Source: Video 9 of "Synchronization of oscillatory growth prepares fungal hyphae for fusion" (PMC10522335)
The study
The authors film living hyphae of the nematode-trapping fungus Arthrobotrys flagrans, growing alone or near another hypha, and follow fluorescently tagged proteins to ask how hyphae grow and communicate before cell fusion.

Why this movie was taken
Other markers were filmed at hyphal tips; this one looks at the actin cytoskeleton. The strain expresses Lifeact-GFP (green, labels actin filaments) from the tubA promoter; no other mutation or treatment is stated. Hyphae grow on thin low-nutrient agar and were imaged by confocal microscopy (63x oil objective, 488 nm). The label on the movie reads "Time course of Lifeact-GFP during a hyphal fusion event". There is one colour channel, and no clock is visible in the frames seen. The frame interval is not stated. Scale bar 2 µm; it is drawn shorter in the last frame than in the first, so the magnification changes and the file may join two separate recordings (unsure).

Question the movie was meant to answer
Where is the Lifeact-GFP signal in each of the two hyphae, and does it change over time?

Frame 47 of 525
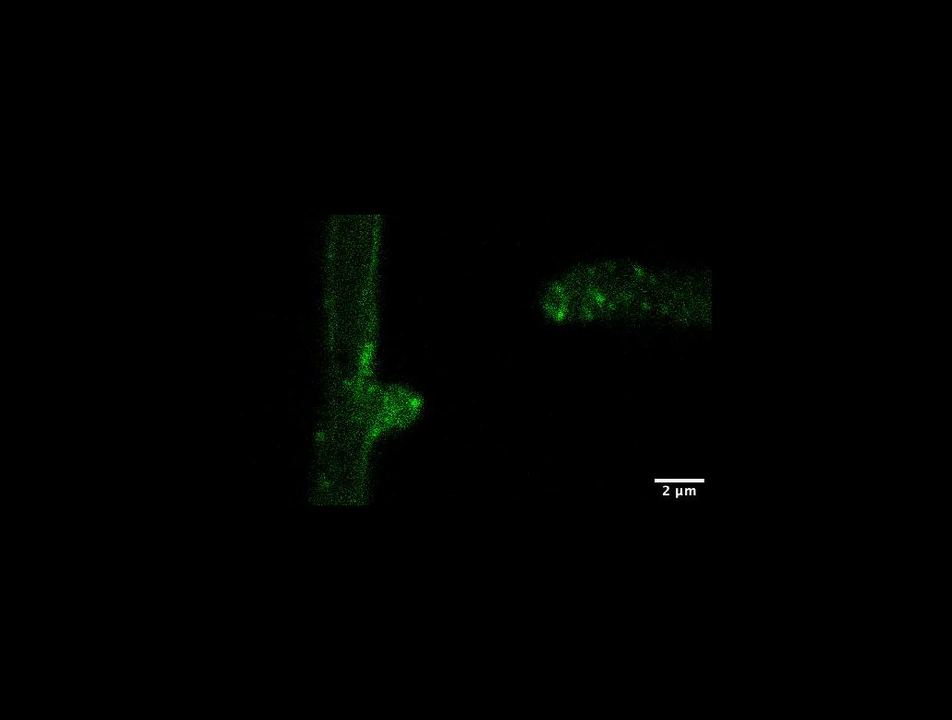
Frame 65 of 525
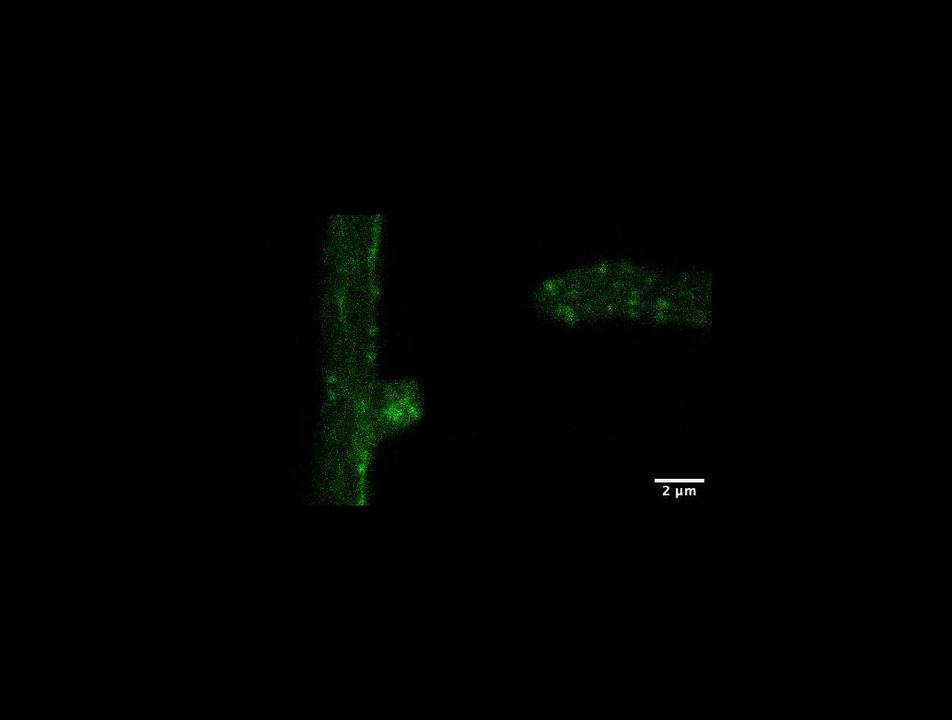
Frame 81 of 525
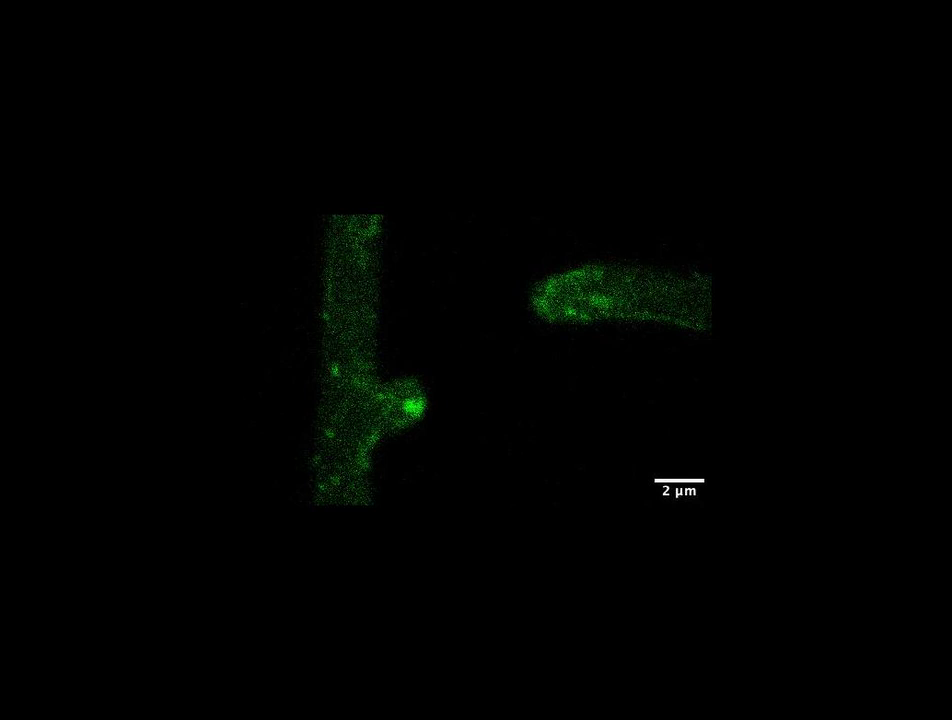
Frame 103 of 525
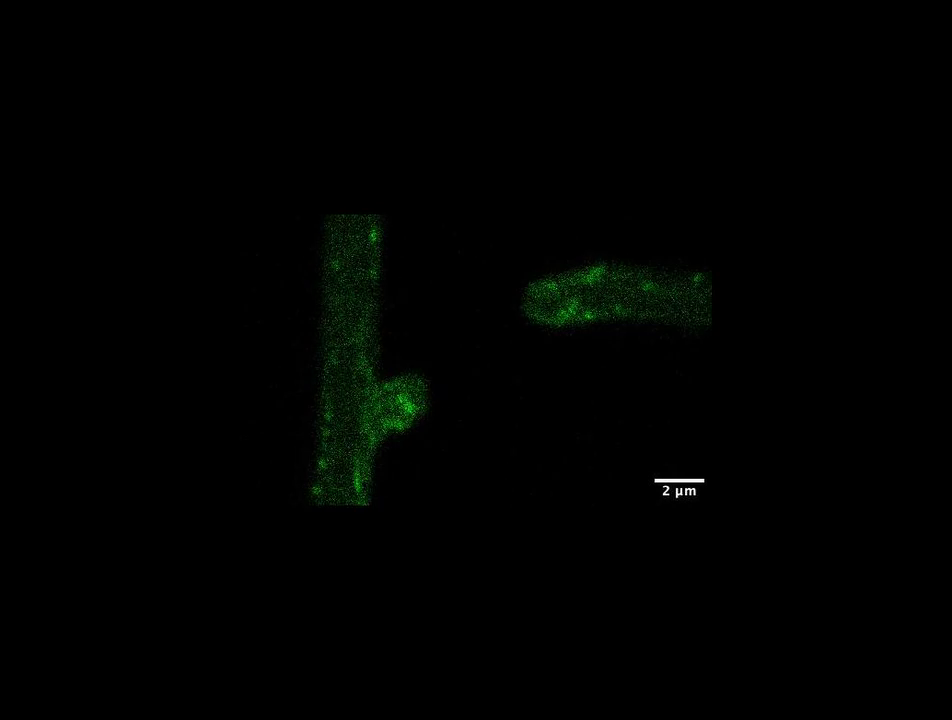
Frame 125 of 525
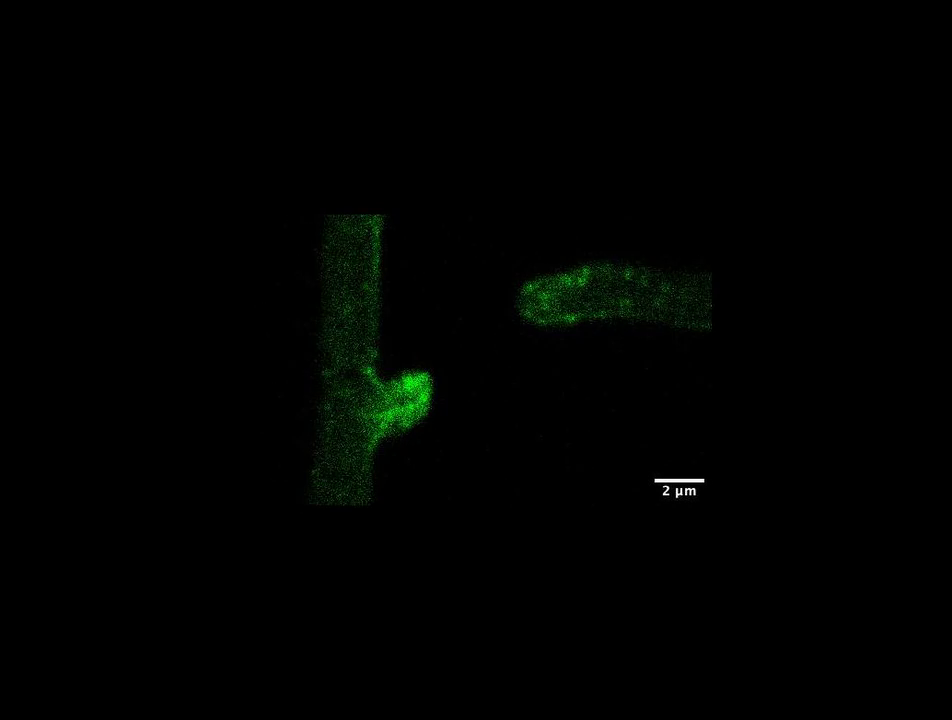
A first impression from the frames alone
Filamentous actin builds up alternately at the two approaching tips, in repeated bouts. Lifeact-GFP fills the bulge in repeated bouts (for example frames 120-125, 194-209, 269, 344) and thins to a few spots between them (179, 239, 299-314, 373). The facing apex is often fuller while the bulge is poor (165, 239, more weakly 299 and 373) and reduced to patches while the bulge is full (209, 269, 344). The measured signals in the notes are moderately anticorrelated before contact. In Neurospora, interacting tips alternate signalling proteins; here the actin machinery itself appears to take turns. Inference: periodic signalling may gate cable assembly and delivery of signal-carrying or wall-building vesicles, so actin could be an output or a working part of the dialogue. The alternation is graded, and neither tip empties.

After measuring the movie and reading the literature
Actin builds up alternately at two approaching tips
In one pair of fungal filaments growing toward each other to fuse, the actin skeleton brightens strongly in one tip and more weakly in the other by turns, about every two and a half minutes, and the source paper already plots this rhythm from this same recording.

Two limits come first. The files hold no volume marker and no unrelated or solitary Lifeact hypha, so the first reader's own refuting tests cannot be run. And over the whole approach, a phase-randomised test of the reciprocity gives p=0.20. This is one pair of hyphae.

Within that pair the observation is there. The movie has 136 distinct images. Actin in the bulge peaks at frames 54, 125, 196, 271 and 342; the facing tip peaks at 87, 159, 234, 297 and 365, each between two bulge peaks: 5 of 5 before contact (the last precedes the post-contact bulge peak at 406). Both repeat about every 19 images, roughly 148 s on the published axis. Dense filaments fill the bulge at its peaks and separate patches remain at troughs. The bulge swings more than twofold, the facing tip modestly.

How firm is the turn-taking? Measured between bulge extremes, the raw facing tip moves oppositely in 10 of 10 half-cycles. Some of this could be shared dimming, since the trunk also dips at every bulge peak and the facing rear often does. Dividing the facing tip by its own rear, which cancels such a factor, leaves 9 or 10 of 10 opposite steps, but the correlation falls from -0.49 to between -0.31 and -0.36, and extra in-phase peaks appear. Dividing by trunk leaves only 6 of 10, and a trunk-plus-rear background removes the correlation (-0.09) and lets the phase drift late. The trunk belongs to the bulge's cell, so it is not a neutral reference, yet these results limit confidence. The bouts are firm; reciprocity is moderate.

Other markers behave alike in 2 of 3 movies opened: chitin synthase and calcium give -0.55; SofT in Video 5 gave only -0.22 by a crude measure.

The source paper already contains the finding. Figure 3-figure supplement 2b shows stills, a kymograph and alternating two-tip traces from this very recording, and its seven bulge peaks fit mine; a second Lifeact pair is shown above it. The text reports Lifeact oscillation at interacting tips, 103±27 s, 106 intervals in 10 hyphae. Figures 3 and 4 show the same rhythm for signalling proteins, chitin synthase and calcium.

Seen: alternating actin signal in one pair. Untested: whether actin is an output or a working part of the dialogue, and its phase against SofT or MakB. What is left as new is small: numbers for the phase, the weak facing tip, and an ambiguous dip in the trunk. Low novelty.

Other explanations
1. Two independent oscillators of similar period: about 10%. The full-length surrogate test (p=0.20) does not exclude it for one pair; 2 of 3 other-marker movies argue against it.
2. Shared dimming (display, bleach correction or optical) creating part of the anticorrelation: about 8% as the whole cause. For: trunk and facing rear dip at bulge peaks. Against: frame mean not constant; anti-phase steps remain 9-10 of 10 after the facing tip is divided by its own rear.
3. Focus or movement: about 4%. Not directly tested; filaments at peaks and patches at troughs are hard to get from focus alone.
4. Trunk pool drawn into the bulge: may coexist; cannot explain rises in a separate hypha before contact.

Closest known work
PMC10522335 (opened; nearest): same recording, same two-tip trace, same alternation. Left as new: only a correlation/phase value, the weakness of the facing tip, and the trunk dip.
PMC13075794 (opened by keyword): N. crassa EOP-1 oscillation, alternating SO/MAK-2, discusses the A. flagrans result; not actin in passages read.
PMC4860496 (opened by keyword): dynamic apical actin cables in single A. nidulans hyphae and a suggested calcium link; no interacting pair in passages read.
PMC4238974 (abstract only): MAK-2 complex every ~8 min, out of phase with SOFT.

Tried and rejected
Counting 525 frames as data (136 are distinct). Two joined recordings (rejected). Simple-ratio bleach correction as full cause (frame mean not constant). 25-px cap (-0.20). Trunk+rear normaliser (-0.09; not neutral, since the trunk belongs to the bulge's own cell, but reported as adverse). Facing-tip spot contrast: -0.30 against bulge contrast, +0.28 against bulge intensity, so no clean alternation in that measure. Own-rear ratio (-0.31 to -0.36, p about 0.26, with extra peaks near 50, 121 and 260).

